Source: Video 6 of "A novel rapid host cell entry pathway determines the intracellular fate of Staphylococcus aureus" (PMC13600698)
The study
The authors infect cultured human cells with S. aureus, interfere with sphingomyelin (a plasma membrane lipid) or the host enzyme that cleaves it, and test whether the way bacteria enter affects later infection.

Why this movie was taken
It follows infected host cells over many hours. The cells are HuLEC, human microvascular endothelial cells. Left panel (Ctrl): no toxin. Right panel: pretreated with 100 ng/ml beta-toxin, a bacterial sphingomyelinase used to remove surface sphingomyelin; by the methods, 75 min, removed before infection unless stated otherwise. Green is BODIPY-FL-C12-sphingomyelin, a fluorescent sphingomyelin analogue loaded into the host cells before treatment. Red is S. aureus JE2 expressing mRFP. Grey appears to be transmitted light. Extracellular bacteria were removed with lysostaphin, which was kept at a low dose during imaging. Confocal microscope; the printed clock runs from 4.00 to 19.08 h, presumably after infection. The methods give 20 min intervals, but the file's frame count suggests shorter steps. No scale bar is visible.

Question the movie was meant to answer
How do the host cells and the bacteria change over the course of infection, and does this differ between untreated and beta-toxin-pretreated cells?

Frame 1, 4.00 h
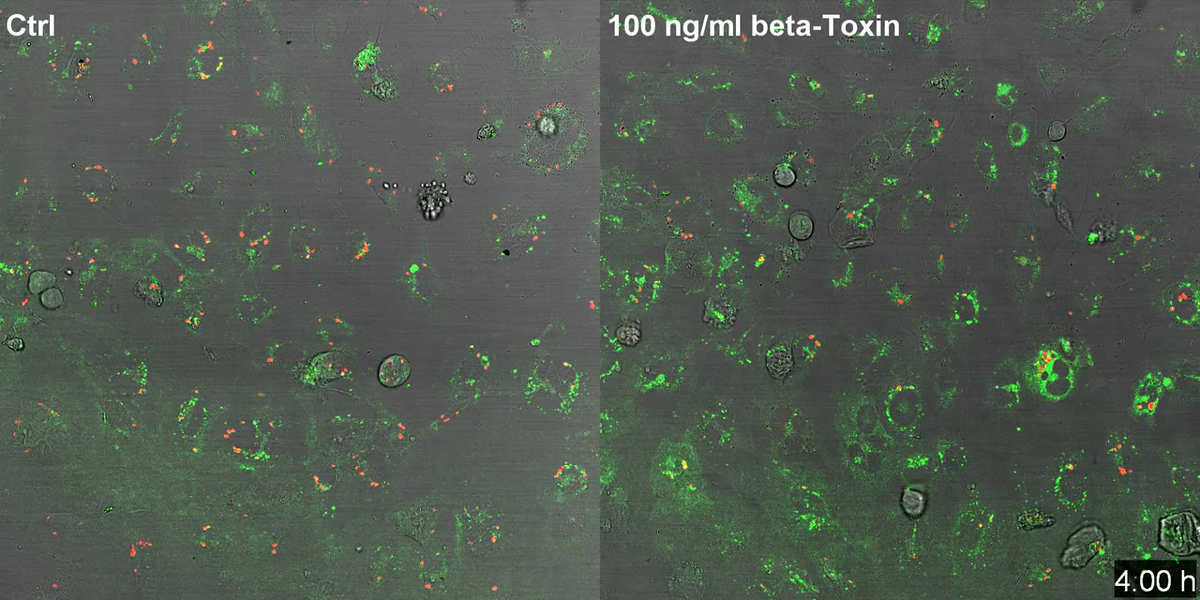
Endothelial cells line small vessels and are not professional phagocytes, yet they engulf S. aureus, classically when fibronectin bridges the bacteria to host integrins. In other work, internalized bacteria sit in phagosomes, and some break out, multiply in the cytosol and kill the host. Sphingomyelin lies mainly in the outer leaflet of the plasma membrane. Beta-toxin cleaves it to ceramide, so pretreatment changes the surface the bacteria meet, and the movie asks whether that alters what follows. Because the fluorophore is on the acyl chain, the signal can mark ceramide products as well as intact sphingomyelin.

At 4 h, infection is established but bacterial loads are low. Most control cells remain spread, with single bacteria or small clusters grouped around the nucleus; with lysostaphin present, most are probably intracellular. The lipid probe sits largely in perinuclear puncta, probably endosomes, lysosomes or Golgi, so much of it has left the surface. Only some bacteria overlap it, which at this resolution cannot tell us whether they are enclosed.

Pretreated cells also carry bacteria, with about half the mRFP area of the control field, while their probe puncta look brighter and a few cells contain large vacuoles, perhaps reflecting altered membrane traffic. Rounded or shrunken cells in both panels may be damaged or detaching, not necessarily because of infection, but one touching pair of smooth, round control cells looks more like daughters finishing division.

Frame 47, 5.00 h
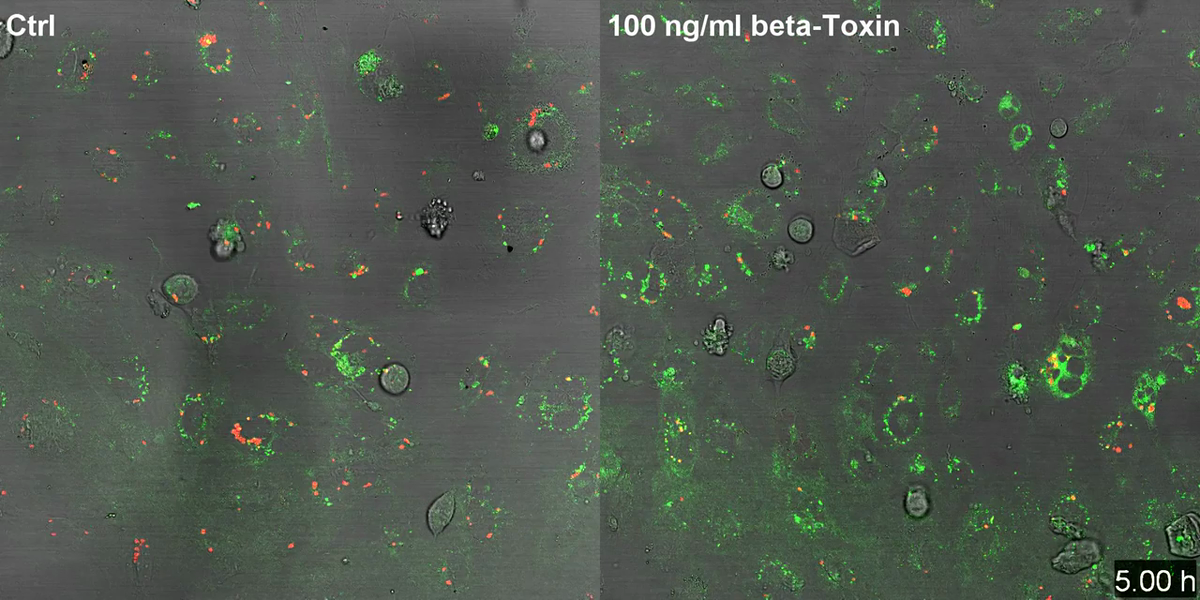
Replication is starting in a minority of host cells rather than everywhere at once. In a few control cells, small perinuclear groups of mRFP bacteria build progressively into compact masses over the hour, while many neighbours keep only scattered bacteria. At least one pretreated cell also gains a larger cluster, so beta-toxin has not abolished growth. In other work, S. aureus grows fastest after phagosomal escape, so these may be early escapers, but no escape marker is shown here.

A rounded pretreated cell blebs into a grape-like mass, an apoptosis-like change, although it shows little mRFP and infection need not be the cause. A blebbed control cell carrying bacteria appears between 4.83 and 5.00 h; it may have rounded up there or drifted in. Not every rounded cell is dying. The touching pair of smooth control cells flattens from 4.17 h and has spread by 4.50 h, as daughters do after division, so part of this infected monolayer was probably still cycling. A granular, contracted control cell also re-spreads, its probe-positive vesicles fanning out around the nucleus.

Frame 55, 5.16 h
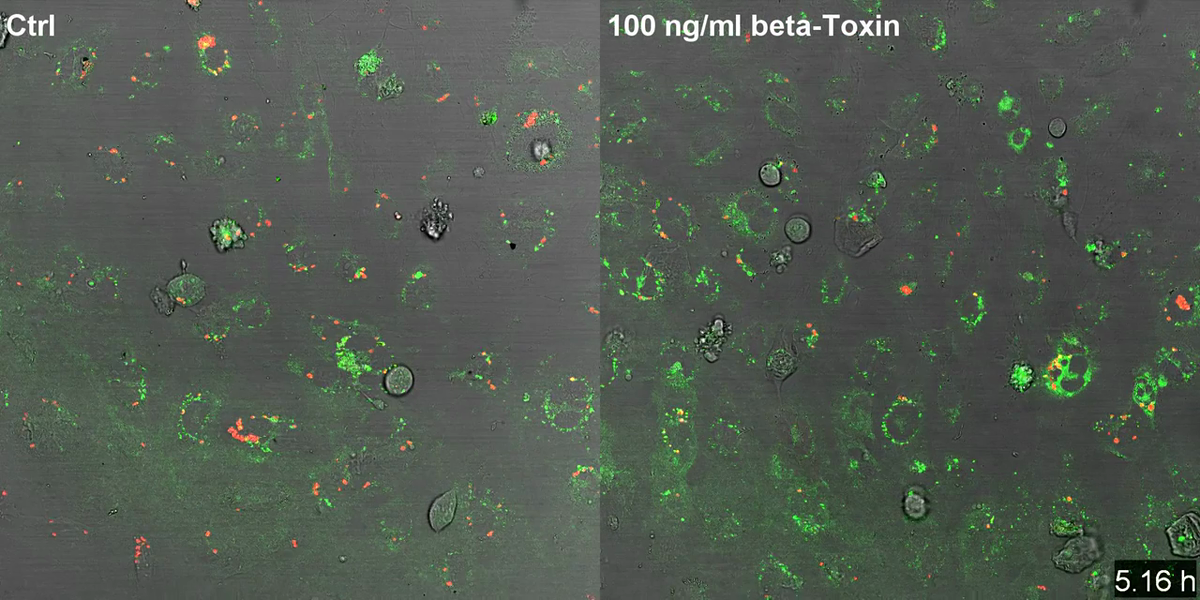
Over these ten minutes death-like remodelling advances in a few cells, while bacterial load hardly changes. That is plausible, since the interval is shorter than a typical S. aureus doubling time inside host cells. The clusters beside control nuclei keep their places, and one looks more compact, but regrouping or a small focus change would explain that as well as division.

The blebbed control cell that appeared just before 5.00 h stays where it was and contracts into a knobbly cluster, its lipid probe now concentrated in the centre. In the pretreated culture, the small rounded cell beside the vacuolated one also becomes compact and lobed, with brighter probe. In apoptosis, actomyosin contraction drives such blebbing and would crowd labelled membranes together, but no death marker is shown, and neither cell is filled with bacteria.

The vacuolated pretreated cell keeps its large vacuoles, with bacteria and probe around them, so its swollen compartments are stable rather than a brief fluctuation.

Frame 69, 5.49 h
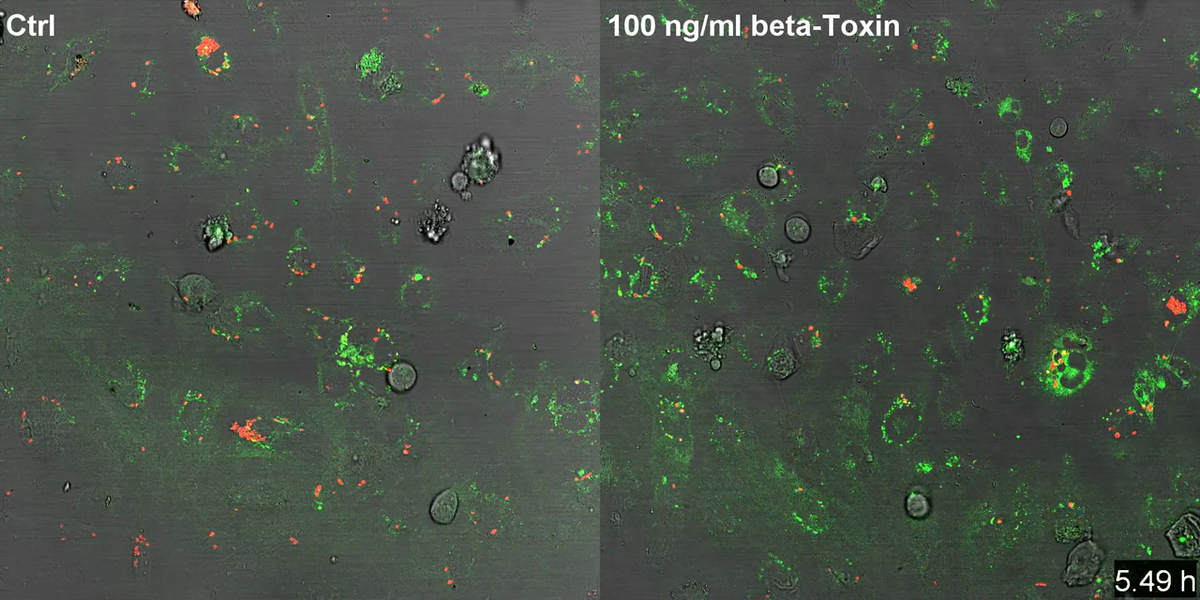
Death has now probably reached a control cell carrying an obvious bacterial cluster. Until 5.16 h this cell was spread, with mRFP bacteria beside its nucleus; by 5.33 h the cluster and probe ring are gone from that spot and a large blebbing body lies next to it. The cell most likely rounded up abruptly, lifting its bacteria out of the focal plane, since little mRFP shows in the body. Detachment of the host and arrival of another dying cell is also possible. In other work, cytosolic S. aureus kills hosts with secreted toxins, but the trigger is not shown here.

Bacterial masses meanwhile enlarge in both cultures, including a dense one at the edge of the pretreated field, consistent with continued replication despite beta-toxin.

The lobed pretreated cell shrinks, shifts and trails thin strands, probably retraction fibres from lost adhesion, and its probe signal narrows to the centre. Its vacuolated neighbour stays spread, but its vacuoles change shape and arrangement, so they persist without being static.

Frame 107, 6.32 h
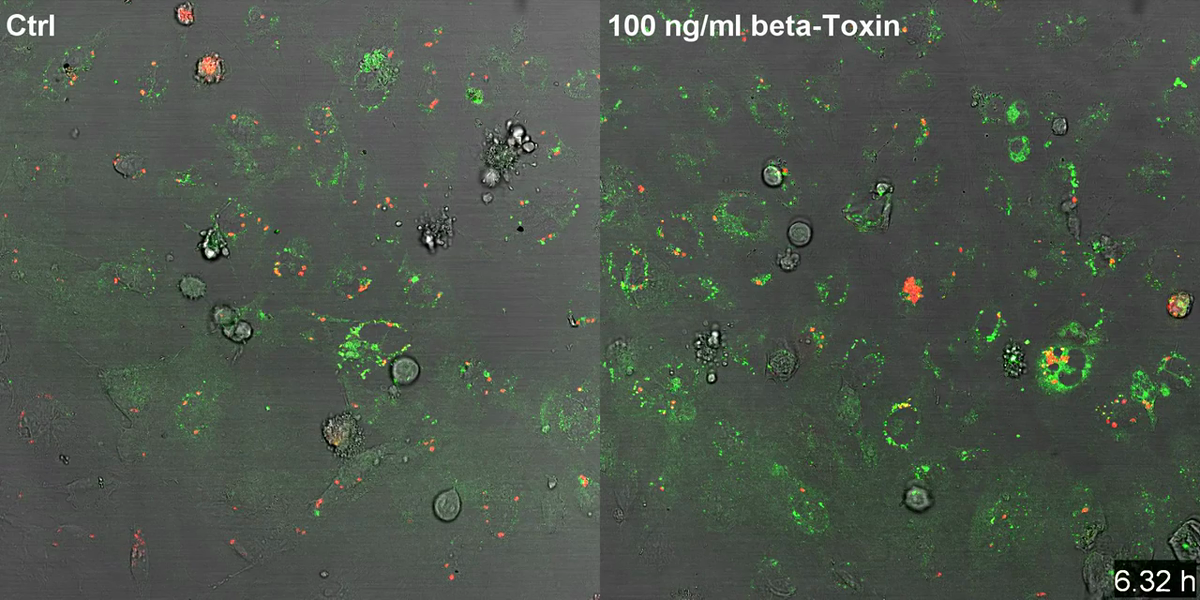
Host cells carrying the largest bacterial masses now collapse in both cultures, linking heavy replication to death more directly than before. One loaded control cell stays spread as its mass enlarges slightly, then contracts between 5.99 and 6.16 h into a granular, blebbing body that still holds mRFP bacteria. A second control cell and the pretreated cell at the field edge round up earlier, by about 5.83 h, their bacteria and lipid probe drawn into one compact body. Such abrupt loss of spreading fits toxin damage by cytosolic bacteria, though no escape or membrane-integrity marker is shown.

As the first cell rounds up, its mRFP fades, probably because bacteria leave the focal plane; this supports the rounding explanation at 5.33 h, although leakage or lysis could contribute.

Load is not the whole story. A sparsely infected control cell apparently contracts and blebs by 5.83 h, whereas the pretreated cell with the enlarging central mass has not visibly collapsed, and the vacuolated cell stays spread while bacteria accumulate between its vacuoles.

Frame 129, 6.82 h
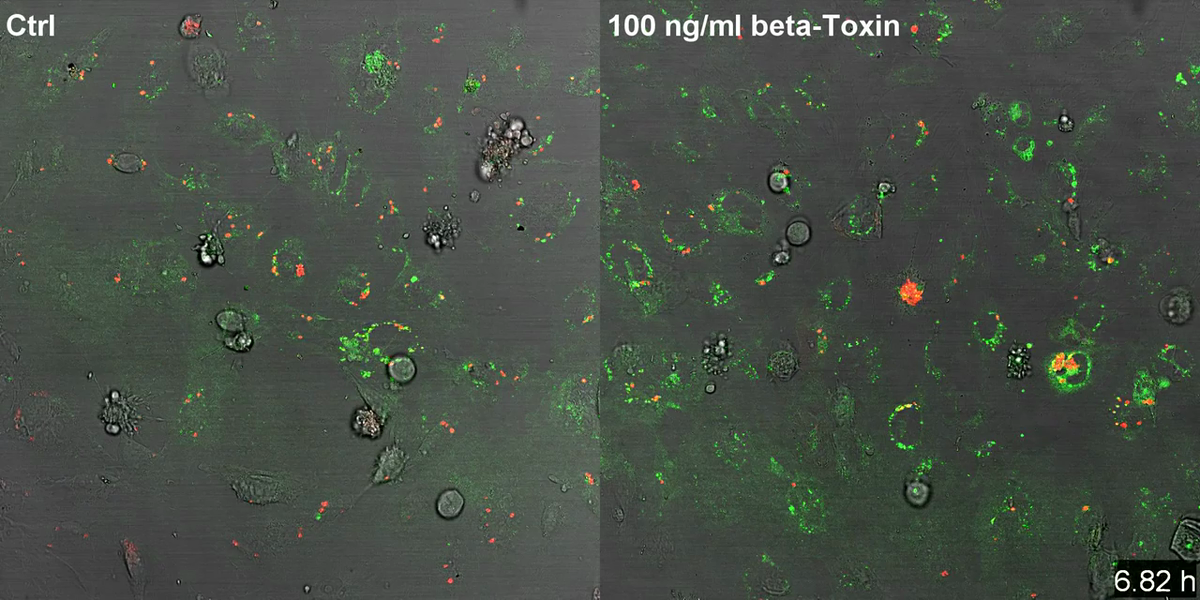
Some heavily infected cells that had already rounded up now seem to lose their integrity, in both cultures. A packed control cell loses its refractile, compact form from 6.49 h, becoming a pale, granular body as its mRFP dwindles and is nearly gone by 6.82 h. The loaded pretreated cell at the field edge holds until 6.66 h, then turns into a similar pale body without mRFP or lipid probe. Probably the host membranes failed, spilling bacteria or letting lysostaphin in to lyse them, though moving out of focus could contribute.

More control cells contract: a sparsely infected one is blebbing by 6.49 h, and another draws into a spindle with a trailing process, so collapse again does not require a visible bacterial mass.

In the vacuolated pretreated cell, bacteria consolidate into a larger mass beside a shrinking vacuole, consistent with replication. The central mass persists, but a granular outline now surrounds it, perhaps early host contraction.

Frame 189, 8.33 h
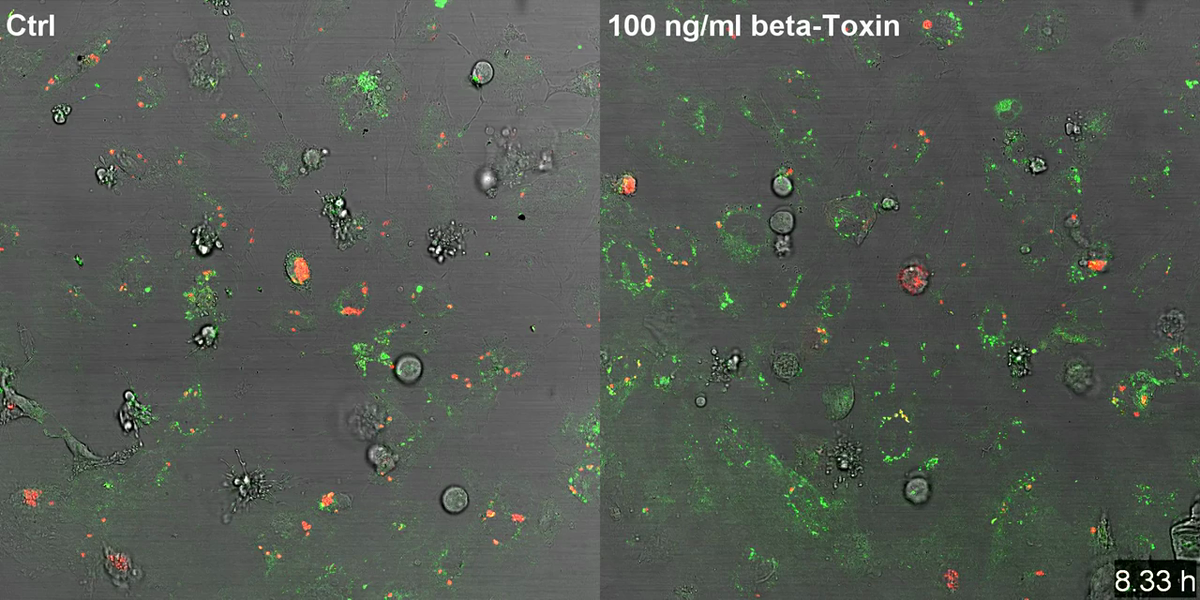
The two pretreated cells with the largest loads now run through the same sequence: replication, contraction, then probable loss of integrity. Around the central mass, spiky strands resembling retraction fibres appear as the host rounds up by 7.49 h, supporting the early contraction suggested at 6.82 h. Its mRFP then spreads through the swelling body and dims. The vacuolated cell loses its open vacuoles and shrinks between 6.99 and 7.49 h, and by 8.33 h only a pale, granular body without mRFP or probe remains at that site. Host membrane failure probably explains this, though bacterial lysis and focus loss remain possible.

In a control cell, a small perinuclear group expands until bacteria nearly fill a compact host, consistent with several divisions. By contrast, bacteria overlapping the probe in a ring-like pretreated cell barely change, perhaps because they remain enclosed.

Sparsely infected cells still contract and bleb in both cultures, so bystander toxin effects or unrelated stress may contribute.

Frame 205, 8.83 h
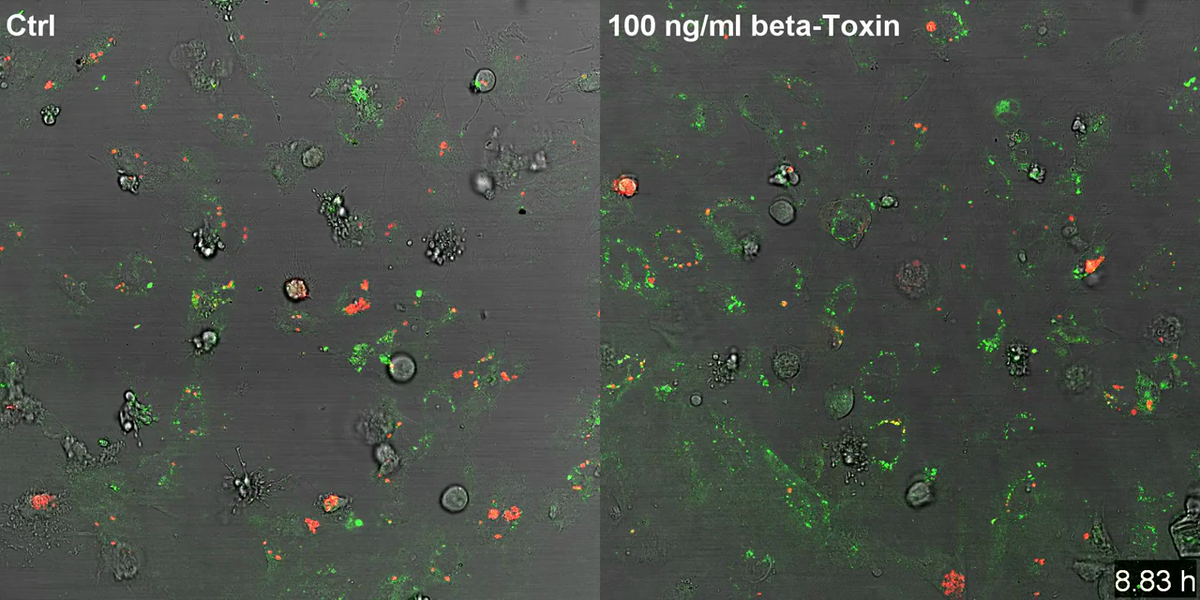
Replication and host collapse now overlap in the control culture. The packed control cell rounds up by 8.58 h, leaving radiating strands that are probably retraction fibres. By 8.83 h it is a smaller, refractile body with dimmer mRFP and little lipid probe, suggesting failing membranes, although lifting out of focus could also dim both signals. Bacterial masses in several still-spread control neighbours enlarge, consistent with continuing division. One loaded host acquires a granular, blebbed margin by 8.83 h, probably the start of its own contraction.

Other cells reach the pale stage: a granular control cell loses its mRFP by 8.58 h, and the drawn-out spindle control cell becomes pale and granular by 8.83 h despite showing no large bacterial mass. The central pretreated cell fades to a near-empty body, completing its earlier swelling and dimming.

A smooth, round pretreated cell with few bacteria becomes lobed. The ring-like cell's probe-overlapping bacteria still show no clear expansion.

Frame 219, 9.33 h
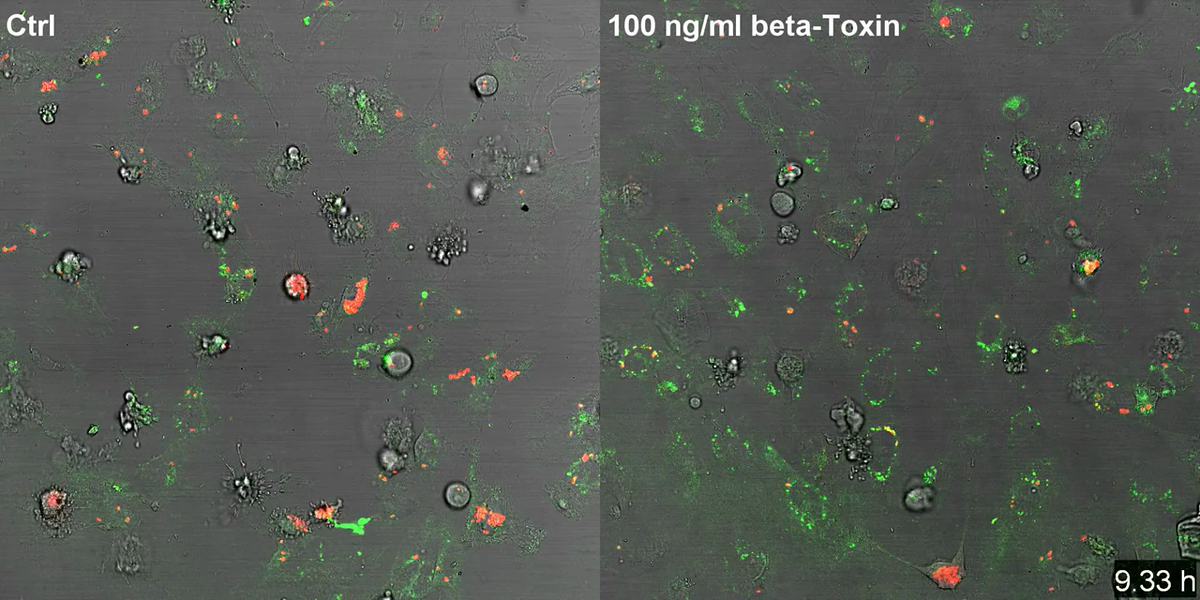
Dense bacterial growth keeps tipping host cells into collapse in both cultures. In control cells, separate mRFP clusters enlarge and merge, one into a continuous curved band by 9.08 h, consistent with division plus crowding as its host narrows. Another loaded control cell gains a granular outline by 9.33 h as its clusters coalesce. The pretreated cell with the large mass near the field's lower border stays spread until 9.08 h, then pulls into an angular body tethered by thin processes. The pretreated cell at the opposite margin goes further: its packed mRFP dims, then only a pale, granular remnant is left, probably after membrane failure.

The packed control cell regains bright mRFP by 9.08 h, so its earlier dimming was probably a focus change, not failing membranes.

Sparsely infected cells still collapse: a smooth, round pretreated cell becomes lobed after 9.08 h, and a new blebbing control body appears. Probe-overlapping bacteria in the ring-like pretreated cell remain little changed.

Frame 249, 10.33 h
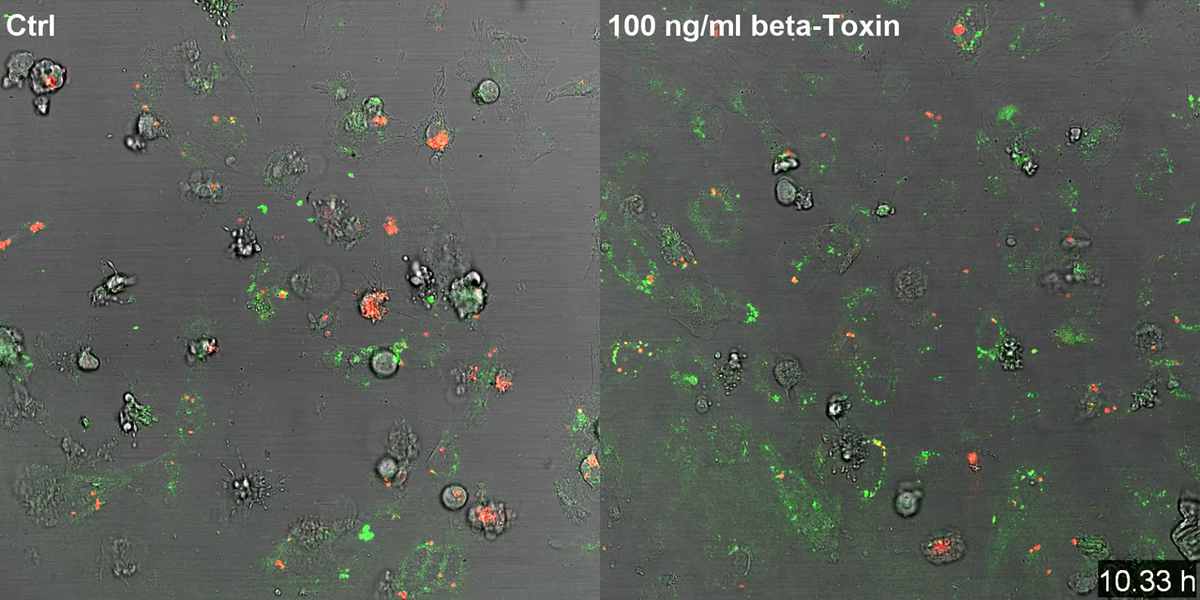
The heavily loaded control cells now pass from contraction to probable lysis, and the final step is fast. The packed cell swells between 9.33 and 9.58 h, its mRFP spreading through a paler body; by 10.08 h a thin-walled balloon lies beside it, and by 10.33 h mRFP is gone. Swelling before signal loss fits membrane failure and water entry better than a focus shift. Two neighbouring hosts with elongated masses stay spread until 9.83 h, contract by 10.08 h, and one is already pale with little mRFP by 10.33 h. The curved-band host instead contracts by 9.83 h but still holds its bacteria.

Pretreated cells follow the same course: the angular, tethered cell releases its processes by 10.08 h and becomes a granular oval, while the bright probe-overlapping mass is lost by then, leaving pale debris. The ring-like cell's bacteria still show no expansion, so colocalization with the probe alone does not predict a bacterium's fate.

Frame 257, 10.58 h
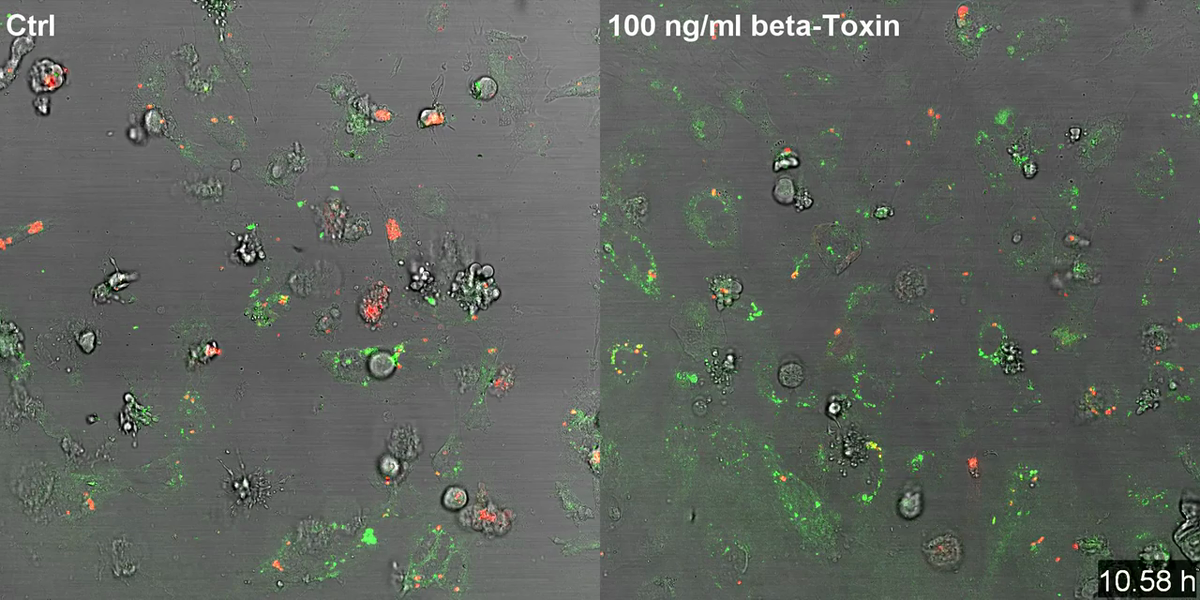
Rounding up and probable membrane failure are now running side by side in different loaded hosts, within a quarter of an hour. In the control culture, the curved-band host loses its compact, spiky form and becomes a paler, granular oval fringed with small vesicles. Its mRFP bacteria spread through this body but are not yet lost, which places probable host permeabilization before bacterial release or lysis. A packed neighbour also flattens into a pale, granular body that still holds mRFP. Another loaded control cell contracts into a small refractile body on a thin tether, while a still-spread host's bacterial mass enlarges; that change probably combines growth with rearrangement, being rather fast for division alone.

In the pretreated culture, the formerly tethered oval rounds into a pale body and loses most of its mRFP. A blebbed body carrying probe and bacteria also appears, perhaps a nearby granular infected cell that detached, since that cell is gone from its place. The ring-like cell remains unchanged.

